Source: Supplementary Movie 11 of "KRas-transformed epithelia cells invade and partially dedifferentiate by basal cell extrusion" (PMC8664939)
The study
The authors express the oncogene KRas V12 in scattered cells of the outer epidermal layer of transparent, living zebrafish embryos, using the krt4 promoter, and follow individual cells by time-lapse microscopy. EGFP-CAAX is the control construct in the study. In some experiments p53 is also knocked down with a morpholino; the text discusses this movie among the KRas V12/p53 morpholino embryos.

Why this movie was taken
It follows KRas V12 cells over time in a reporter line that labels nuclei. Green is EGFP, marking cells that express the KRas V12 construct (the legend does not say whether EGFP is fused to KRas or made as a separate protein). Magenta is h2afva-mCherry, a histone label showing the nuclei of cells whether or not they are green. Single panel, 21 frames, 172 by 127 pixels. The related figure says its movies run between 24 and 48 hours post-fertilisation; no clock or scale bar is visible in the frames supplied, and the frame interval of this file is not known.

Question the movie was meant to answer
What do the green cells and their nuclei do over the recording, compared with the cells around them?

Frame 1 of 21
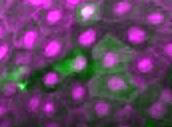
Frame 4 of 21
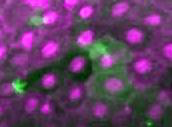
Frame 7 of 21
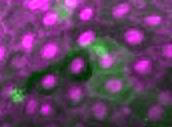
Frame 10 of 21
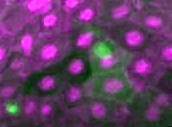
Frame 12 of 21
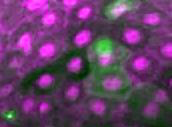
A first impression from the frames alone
Motile EGFP bodies have no visible travelling nucleus. Seen: the bodies move and reshape over many frames, but every nucleus they cover stays behind and no histone spot moves with them. Established: h2afva-mCherry should label nuclei whether or not a cell carries the construct, and enucleate cell fragments can crawl in other systems. Inference: these may be motile fragments shed by KRas V12 cells, or intact cells whose nuclei are out of plane, dim or masked by resident nuclei. Anucleate motile fragments from transformed skin cells would be notable.

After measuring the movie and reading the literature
Crawling green body shows no clear nucleus
In one movie, one crawling green body in zebrafish skin shows no nuclear label in its visible part while it is round (4 of 4 frames) and then appears to split in two; faint signal in some frames before and after means a dim nucleus is more likely than a nucleus-free fragment.

No DNA dye or depth stack exists for this movie, so whether these green bodies contain DNA cannot be tested here. What can be tested is whether the histone label travels with them.

For one body the answer is mostly no. While it is round, in frames 10-13, green rises by 72 grey levels and histone by 1.8 in the three quarters not covering a resident nucleus. It is below the null limit in 4 of 4 frames; a 40-level artificial nucleus was found in 4 of 4 and a 20-level one in 3 of 4. The averaged limit is about 10-15% of nearby nuclei. Resident nuclei do not travel with the body.

Other frames are less clean. The same body is slightly above the limit in frames 7 and 8, and so are 4 of 8 pieces after the split. A second body is below in 8 of 9 frames, with few null placements. Frames 1-6 are inconclusive and 19-21 untested. A dim nucleus therefore remains possible, and the observation is only partly confirmed.

The body then becomes two similar pieces (56:44 by EGFP) that lie apart later. This single event looks like division, as the authors say. But total green drifts from 17,680 to about 22,000 and falls to 16,248, and two overlapping cells could mimic a split. If it is mitosis, bright chromatin should be seen; its absence is unexplained. I judge a nucleated cell with weak or missed label most likely (about 80%), possibly a leukocyte, and an anucleate fragment unlikely (5-6%).

Repetition is 0 of 2. Movie 7 shows a nucleus in a live KRas cell and green pieces after death. In Movie 9 the body is redder than the median equally green pixel in 8 of 8 early frames but 2 of 7 late ones, which leans to a nucleus early without excluding bleed-through.

In Fig. 3c one of two arrowed bodies is plain green, though its field was not matched to this file. Referees had asked whether moving bodies contain the Ras cell nucleus, and the authors answered with other evidence. So the question is already published. What is left as new is a limit on histone signal in one body of one movie: by itself, this file supports a division by shape, not by a visible dividing nucleus.

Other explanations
1. EGFP-carrying leukocytes, about 25%, overlapping with the best explanation because they are nucleated. For: branching, elongated movement; leukocytes engulf Ras-cell fragments in zebrafish skin; referee 2 not convinced macrophages were excluded. Against: authors report no mpeg or L-plastin colocalisation and fading of engulfed EGFP. No marker here.

2. Anucleate motile fragments, about 6%. For: frames 10-13 negative in the clear part (4 of 4); motile cytoplasts exist elsewhere. Against: rounding and split into similar pieces; body area about 230-325 px against 70-161 px for measured resident nuclei at a fixed threshold, so not a tiny remnant; weak red in some frames; no parent shedding it was seen.

3. Two overlapping cells separating at frame 14, about 15%; this changes the division, not the nuclear question. For: bodies abut in frames 5-6 and 10-11; EGFP total rises before frame 13. Against: a second body is followed separately at the top from frame 7.

4. Apoptotic debris, below 5%. For: green pieces without matching histone after death in Movie 7. Against: sustained shape change and movement.

5. Display or compression removing red, about 5%. Against: nuclei remain visible in green cells and under the body. Not tested directly.

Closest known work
Nearest: PMC8664939 (source, opened). Same: these motile bodies, a claimed division, referees asking about a nucleus. New here: only a measured limit on histone signal in one body.

PMC3001901 (opened, passages). Same: Ras-transformed zebrafish skin cells, fragments and cytoplasmic tethers handled by leukocytes. Differs: other Ras construct and cell types; no anucleate crawling body tested.

PMC13419584 (preprint, opened, passages). Same: motile cytoplasts lacking nuclear signal in vivo. Differs: mouse lung neutrophils.

Not opened, abstracts only: PMC10958491 (division of fish skin cells without DNA replication), PMC4221567 (HRasV12 epidermis attracts leukocytes), PMC2645504 (cytofission model).

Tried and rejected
- My earlier draft was wrong on Movie 9. Corrected from a check: early body-centre red is 226-247, above the median of equally green pixels elsewhere (184-227) in 8 of 8 frames, but above their 75th percentile in only 4 of 8, near saturation, and those pixels may include nuclei. Late red is 109-144, above the median (109-152) in 2 of 7. In a check red looks narrower than green early. A nucleus and bleed-through are not separated.
- Earlier draft limit of 5-10% of a neighbour ignored noise; now 10-15%.
- A check profiles rejected: some centres fell on the drawn arrow.
- In a check positions (85,66), (85,27) and (79,28) were off nuclei and are not used.
- Matching Fig. 3c to the movie by eye failed.
- No control-construct movie with a nuclear label was available.
- Frames 19-21 injection test and a compression test were not run.

